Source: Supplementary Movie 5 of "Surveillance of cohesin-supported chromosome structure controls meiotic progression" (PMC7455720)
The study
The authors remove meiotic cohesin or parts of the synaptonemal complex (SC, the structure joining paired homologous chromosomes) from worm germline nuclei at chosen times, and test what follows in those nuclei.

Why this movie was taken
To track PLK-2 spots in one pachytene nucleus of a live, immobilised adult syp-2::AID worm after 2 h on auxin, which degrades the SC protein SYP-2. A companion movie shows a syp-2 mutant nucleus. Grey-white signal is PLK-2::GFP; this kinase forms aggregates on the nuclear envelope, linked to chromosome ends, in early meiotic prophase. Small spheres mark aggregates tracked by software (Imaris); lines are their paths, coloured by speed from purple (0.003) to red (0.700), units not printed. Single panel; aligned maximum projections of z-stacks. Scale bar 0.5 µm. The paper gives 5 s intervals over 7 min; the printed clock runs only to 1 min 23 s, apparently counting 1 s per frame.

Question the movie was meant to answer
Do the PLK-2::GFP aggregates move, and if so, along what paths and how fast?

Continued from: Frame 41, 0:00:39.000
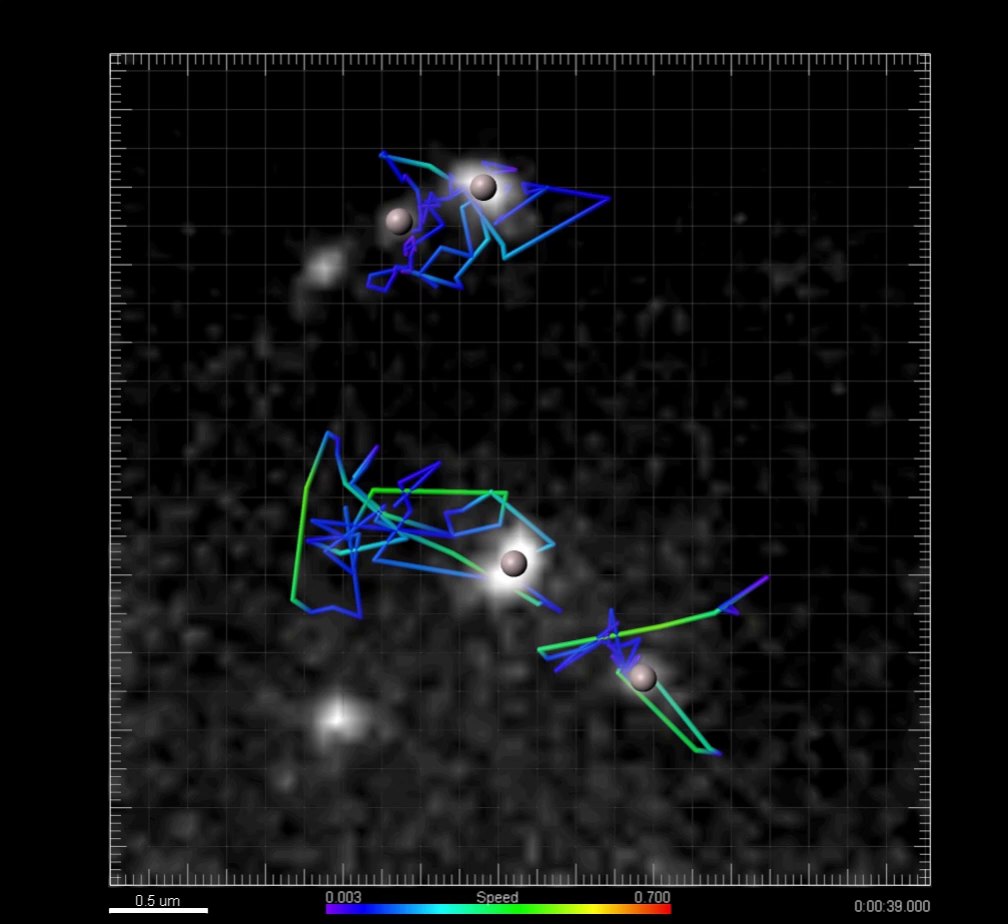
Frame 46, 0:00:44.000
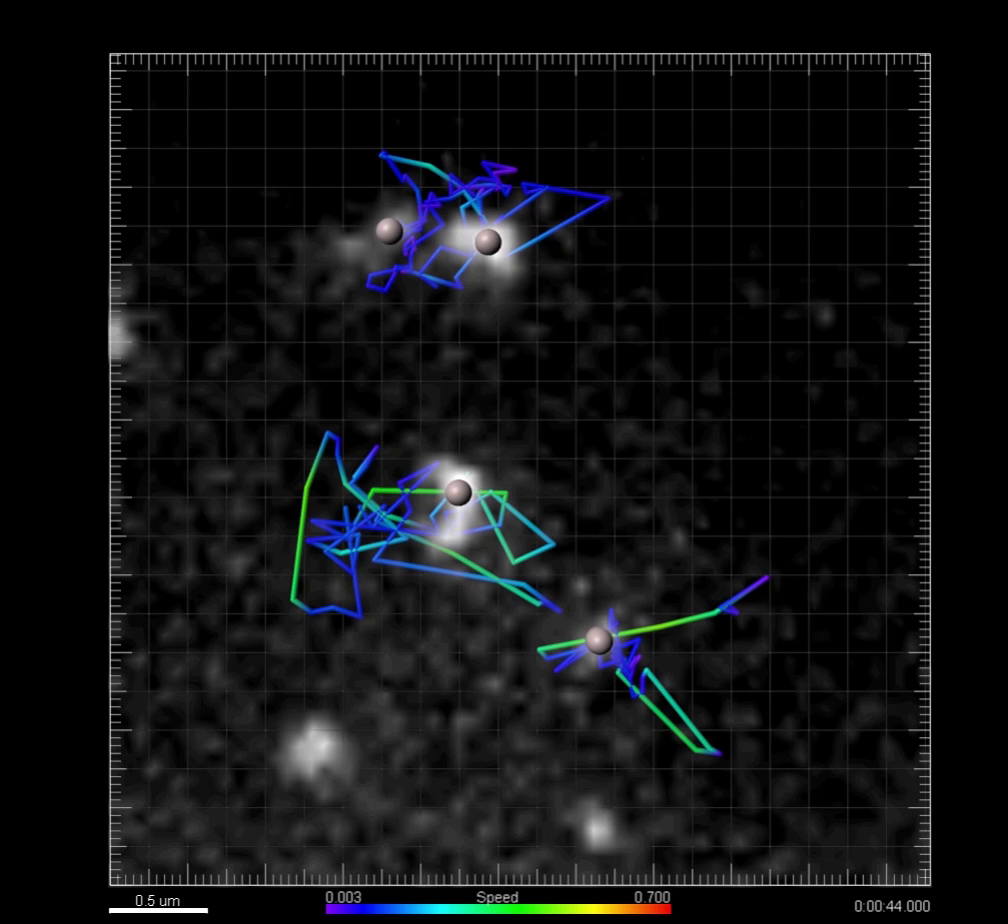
The far-side group of PLK-2 aggregates springs apart and regathers, so even its most compact state was not a lasting union of chromosome ends. In one step the bright patch gives way to two weak spots about 0.55 µm apart. If both came from it, they moved roughly 0.5 and 0.75 µm, or 0.1 and 0.15 µm/s at 5 s intervals. They close to about 0.35 µm, merge, then move more slowly and brighten into a two-lobed patch. Fast separation followed by slower regathering suggests uneven dynein pulls on loosely linked ends. The dimming could partly reflect axial motion, and the second track bridges a gap.

The early runner makes short moves, netting about 0.3 µm. In the other group, the bright patch shifts a similar distance the opposite way along one axis, ruling out pure drift. Its partner approaches to about 0.3 µm, then withdraws to 0.5 µm, while the unmarked spot closes in. Newly visible patches may have entered from another depth or belong to neighbouring nuclei.

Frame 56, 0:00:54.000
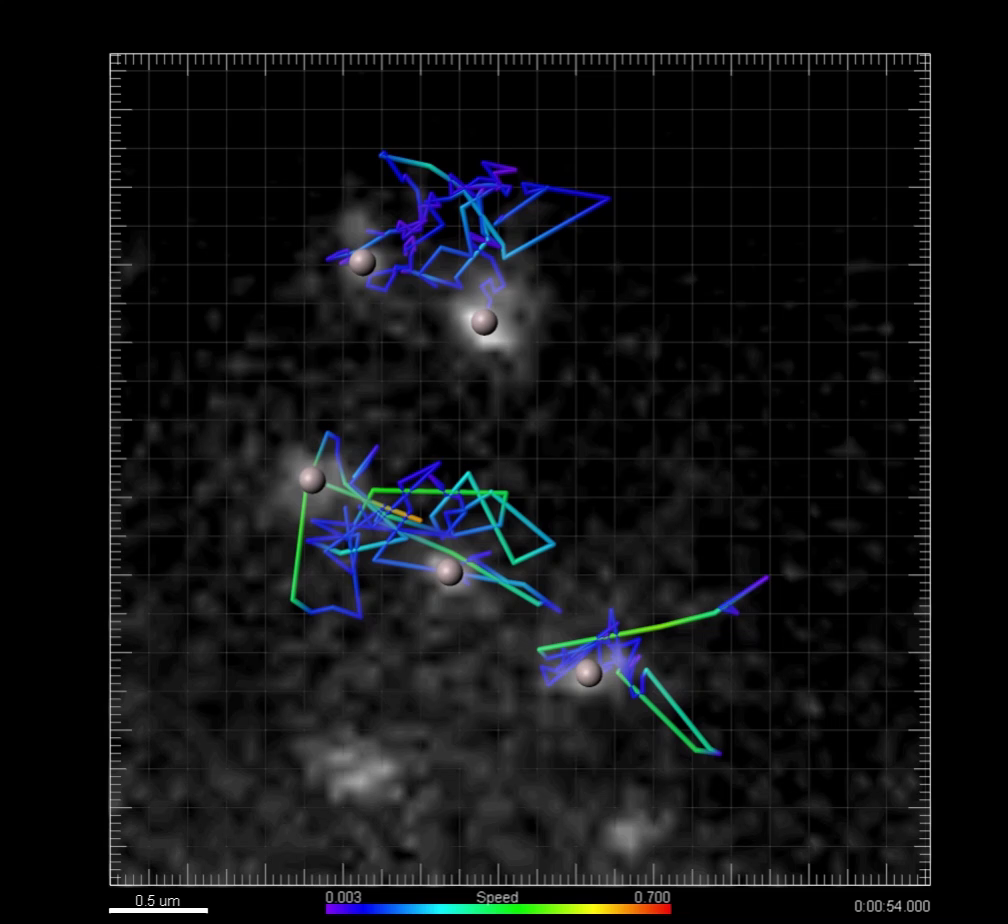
The far-side PLK-2 cluster leaves its territory, meets the early long runner and snaps back, so chromosome ends from separate groups can contact each other and part within seconds. From its compact two-lobed state it dims and strings out toward the runner, covering about 1.1 µm over three steps (roughly 0.07 µm/s at 5 s intervals). By clock 0:50 its old territory is empty, and one elongated bright patch with a single marker lies at the runner's position. One step later a bright two-lobed patch is back about 0.6 µm away (0.12 µm/s), leaving the runner behind as a weaker spot. Other aggregates barely move in these steps, so this is no shift of the whole nucleus. A dynein pull followed by recoil of stretched chromatin would explain it, though overlap in depth cannot be excluded.

The returned cluster then opens until its markers stand about 0.85 µm apart. The departing spot's straight path spans roughly 0.6 µm, but weak signal and a newly resumed track leave a false link possible.

The early runner itself goes about 0.3 µm out and mostly back. The other pair widens from 0.5 to about 0.7 µm, its brighter member creeping 0.4 µm toward the far-side group.

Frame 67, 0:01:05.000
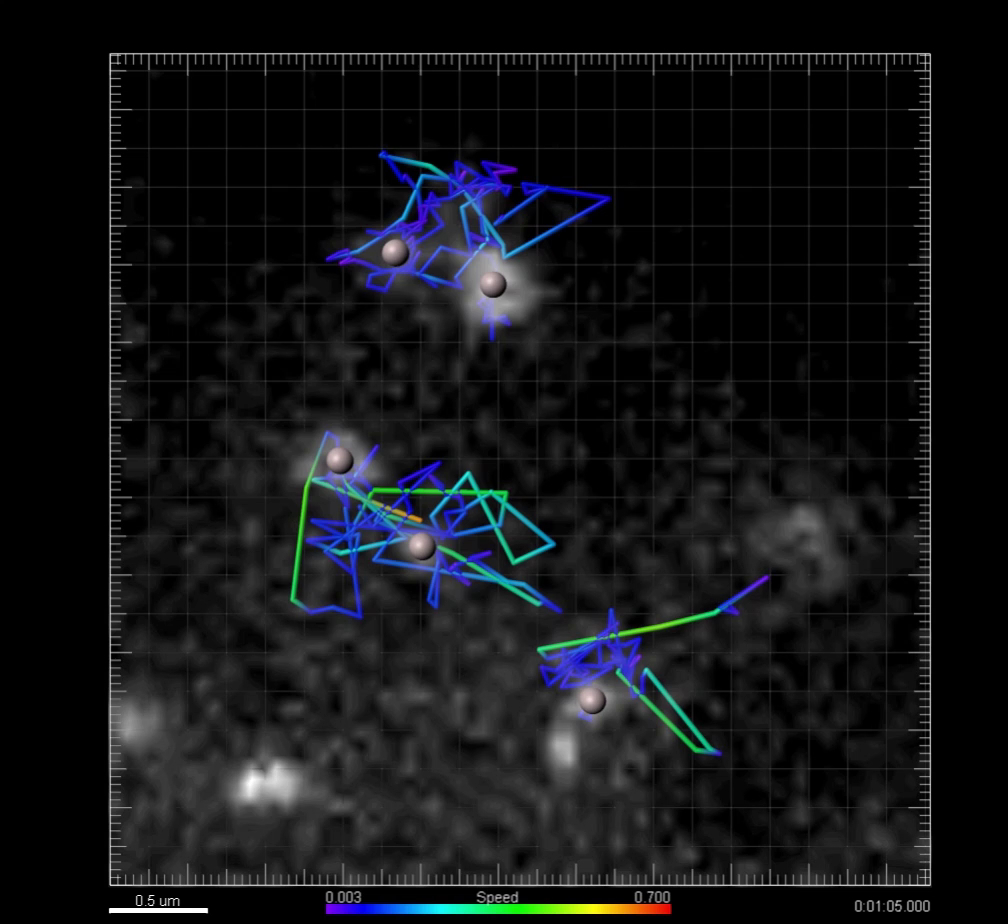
The far-side PLK-2 aggregates stay apart instead of rejoining, so the chromosome ends they presumably mark seem less tightly associated than in earlier cycles. Their gap fluctuates between about 0.5 and 0.85 µm; one moves out and back by 0.2 to 0.3 µm. Nearly all tracked steps are now slower than 40 nm/s at 5 s intervals, the background measured for SUN-1 aggregates in killed worms (PMC2991264), so strong pulls are probably infrequent and this jitter needs no motor.

The bright unmarked aggregate is the exception: it moves nearly 1 µm away from the tracked group over seven steps, unevenly, with two steps above 0.3 µm (about 0.06 to 0.07 µm/s) separated by near-pauses. It begins compact, stretches and dims, then brightens with two lobes, suggesting a loose cluster, though depth changes could contribute and it may belong to a neighbouring nucleus.

Another unmarked aggregate moves about 0.4 µm in the last two steps to within 0.3 µm of the early runner: perhaps a new encounter, or projection overlap. In the other group, a third marker appears on faint signal and then disappears, modestly supporting the idea of more than two ends. These opposing moves again exclude simple drift.

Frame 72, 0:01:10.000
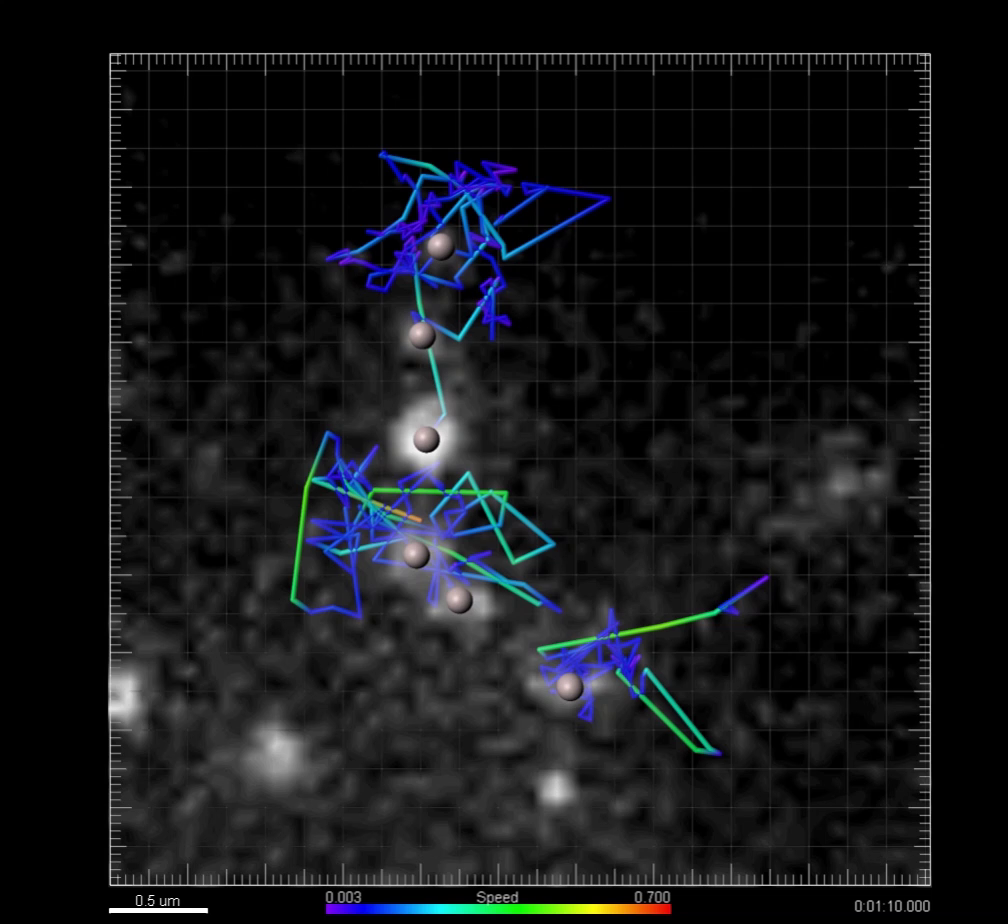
The top pair's bright PLK-2 cluster makes its first long run, so ends that had mostly regrouped within a small territory can still be pulled far. It holds nearly still, then stretches into a multi-lobed patch and condenses again about 0.7 µm away within two steps (roughly 0.07 µm/s at 5 s intervals), before slowing just over half a micrometre from the far-side group. Stretching during the fast phase suggests unevenly pulled ends, probably by dynein, with weaker PLK-2 signal trailing. The tracker probably swapped identities: the partner's path, missing for one step, jumps onto the bright cluster. A third marker now persists on faint signal, modestly strengthening the case for more than two ends.

The far-side aggregates close from about 0.6 to 0.3 µm, so their separation was again temporary. The early runner's unmarked neighbour withdraws to about 0.5 µm, making that encounter transient too. The bright unmarked aggregate shifts slightly opposite to the run, so drift cannot explain it.

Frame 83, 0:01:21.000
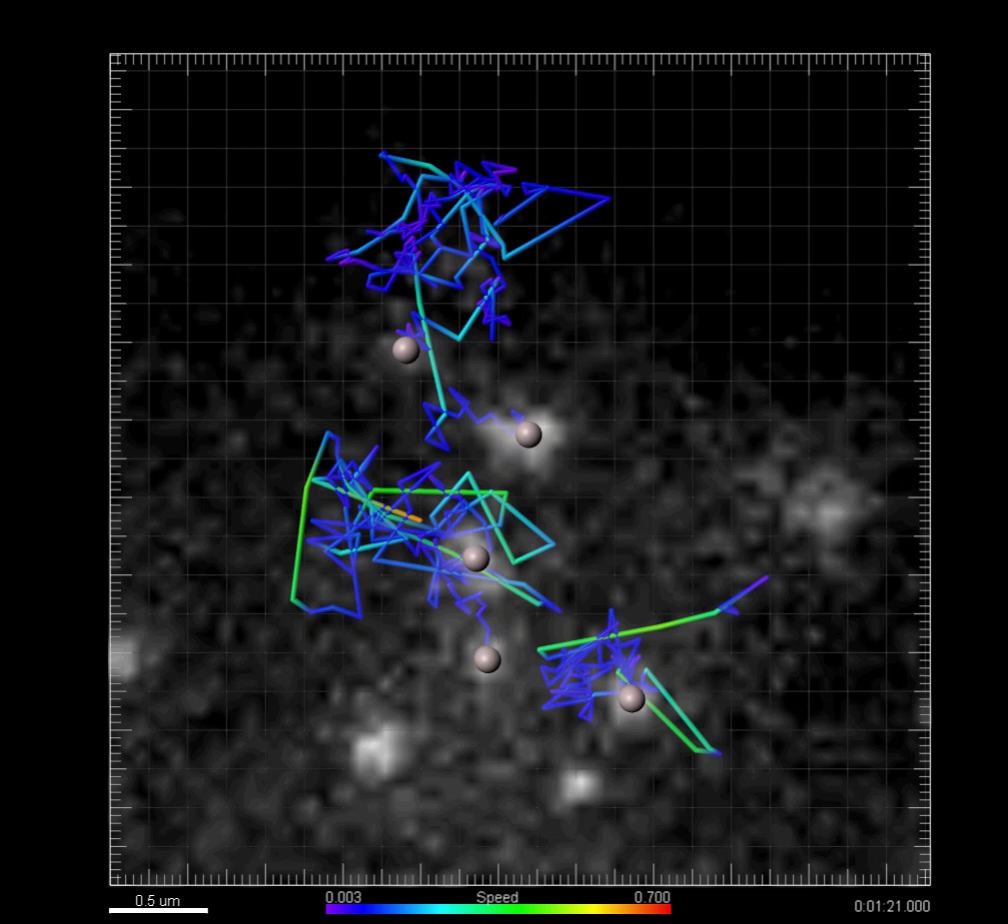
Slow, small-step movement now dominates among the tracked PLK-2 aggregates, and several of them, with the chromosome ends they presumably mark, shift the same way. After its run, the bright cluster from the other group backs up about 0.2 µm toward its trailing partner, then creeps sideways, ending some 0.5 µm from its starting point (about 0.01 µm/s net at 5 s intervals). That is within the background measured for SUN-1 aggregates in killed worms (below 0.04 µm/s, PMC2991264), so this creep is not evidence of motor pulling. The early runner shifts about 0.3 µm the same way, mostly in one step, so nuclear rotation or drift probably contributes. A fainter unmarked patch and the trailing partner shift slightly the opposite way, so it cannot explain everything. Nor is the quiet universal: the bright unmarked aggregate makes two turning jumps of about 0.4 µm at the start (0.08 µm/s), then ends about 0.5 µm from where it began.

The partner lies about 0.35 µm from the bright cluster early on, then 0.75 µm away, while the far-side pair blurs into one elongated patch and reopens to about 0.5 µm. Association thus remains reversible, or projection overlap mimics it. The third marker in the bright cluster's group was soon lost on faint signal, which weakens the earlier evidence for a third aggregate there.

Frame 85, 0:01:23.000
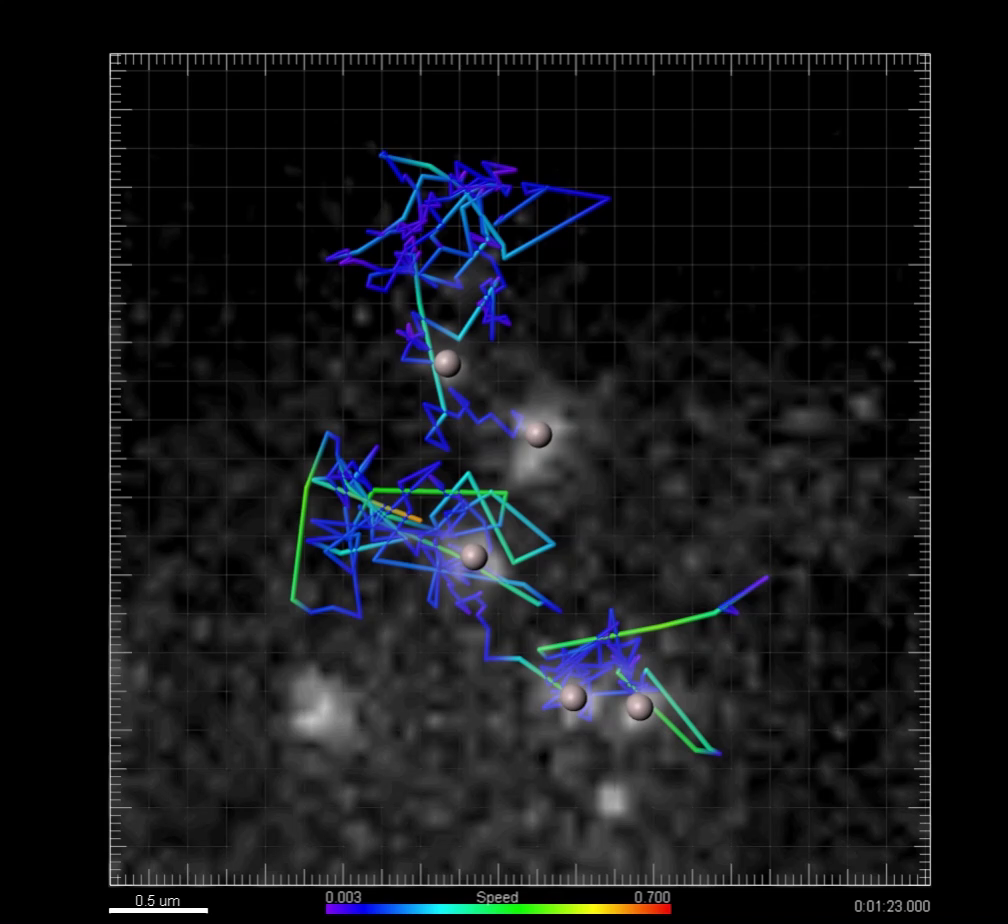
PLK-2 aggregates return from slow creep to a directed run, so the chromosome ends they presumably mark remain mobile to the end of the movie. One far-side aggregate moves about 0.15 µm, then 0.35 µm (roughly 0.03 and 0.07 µm/s at 5 s intervals), ending 0.35 µm from the early long runner. Its signal leaves the old position and appears at the new one, favouring real movement, probably dynein-driven, though a spot switch remains possible. Its former partner shifts only about 0.15 µm and returns, so their gap widens to nearly 0.9 µm. A bright unmarked aggregate moves about 0.35 µm the opposite way, excluding simple drift.

The top group's bright cluster stretches into two lobes. Two unmarked patches vanish together in the last step, more likely by leaving the imaged depth than by losing PLK-2.

Overall, the tracks show erratic motion within local territories, broken by brief runs. This fits renewed early-prophase mobility, but without an untreated nucleus the movie cannot show that SYP-2 loss caused it.

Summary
In early prophase, from other work, PLK-2 gathers at chromosome ends on the nuclear envelope. There SUN-1/ZYG-12 couples the ends to dynein and microtubules so homologues can meet. SC assembly normally releases PLK-2 and quiets the ends. Here, after 2 h of SYP-2 depletion, PLK-2 is already aggregated at clock 0:00 and stays so to 1:23 (about 7 min at 5 s per frame).

An early aggregate runs almost 1 µm by 0:06, then mostly jitters, with a straight out-and-back excursion by 0:39. The far-side cluster opens into two spots by 0:24, then repeatedly rejoins and separates. Twice it leaves its territory for the early runner: to within 0.4 µm at 0:26, then onto it as one patch at 0:50, returning within one or two steps each time. The other group also joins and splits; its bright cluster moves about 0.7 µm by 1:10. Slower, partly shared movement follows to 1:21, then a final run at 1:23. Intermittent dynein pulling against chromatin tension probably explains the runs, but neither was imaged; the slow jitter between them may be passive.

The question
Largely answered. PLK-2 aggregates clearly move: reversing, irregular paths mostly fill territories about 1 to 1.5 µm across, broken by brief straight runs (0:06, 0:24, 0:35, 0:50, 1:09, 1:23). Different directions and timing exclude simple drift, though drift or rotation may contribute late. At 5 s intervals, runs reach roughly 0.07 to 0.15 µm/s. About four in five tracked steps are slower than 0.04 µm/s, a speed also seen in killed worms (PMC2991264), so only the minority of faster steps is good evidence of active movement. Dynein-dependent movement of SUN-1/ZYG-12 aggregates has been put near 0.19 µm/s on average (PMC3649994), somewhat faster than these runs.

Speeds remain approximate: the colour scale has no units and seems to assume 1 s per frame, projection hides depth, and lost or exchanged tracks create doubtful segments. One nucleus cannot attribute the motion to SYP-2 loss. The companion movies help: in untreated mid to late pachytene nuclei PLK-2 is mostly diffuse or along threads, whereas treated nuclei show bright aggregates, and those in the syp-2 mutant nucleus also move.

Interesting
First, neighbouring PLK-2 aggregates repeatedly join and part (0:13, 0:24 to 0:54). Chromosome ends may be testing partners without the SC to hold them. In wild-type early prophase most SUN-1 aggregate encounters also last under 1 min (PMC2991264), so this resembles the normal search. Confidence is moderate, because overlap in depth looks similar. Tagging individual pairing-centre proteins, such as HIM-8 for the X, and tracking in 3D would show whether partners are homologous.

Second, some runs retrace their path (early runner, by 0:39; far-side cluster, 0:50 to 0:51), and clusters stretch as they move (0:48, 1:08). Elastic chromatin may pull ends back after dynein lets go. Confidence is low to moderate; opposing motors or spot swaps could mimic it. Acute dynein depletion, faster imaging and laser cutting of the chromosome behind the end could separate these.

Third, initially separate groups meet: the far-side cluster reaches the early runner at 0:26, 0:50 and, as one aggregate, 1:23, and the other group's bright cluster nears the far-side group at 1:10. Territories may thus be open to visits rather than fixed. Confidence is moderate for the 0:50 contact, where the cluster's own territory empties, and low for the rest; longer 3D tracking in many nuclei, corrected for rotation, would test it.

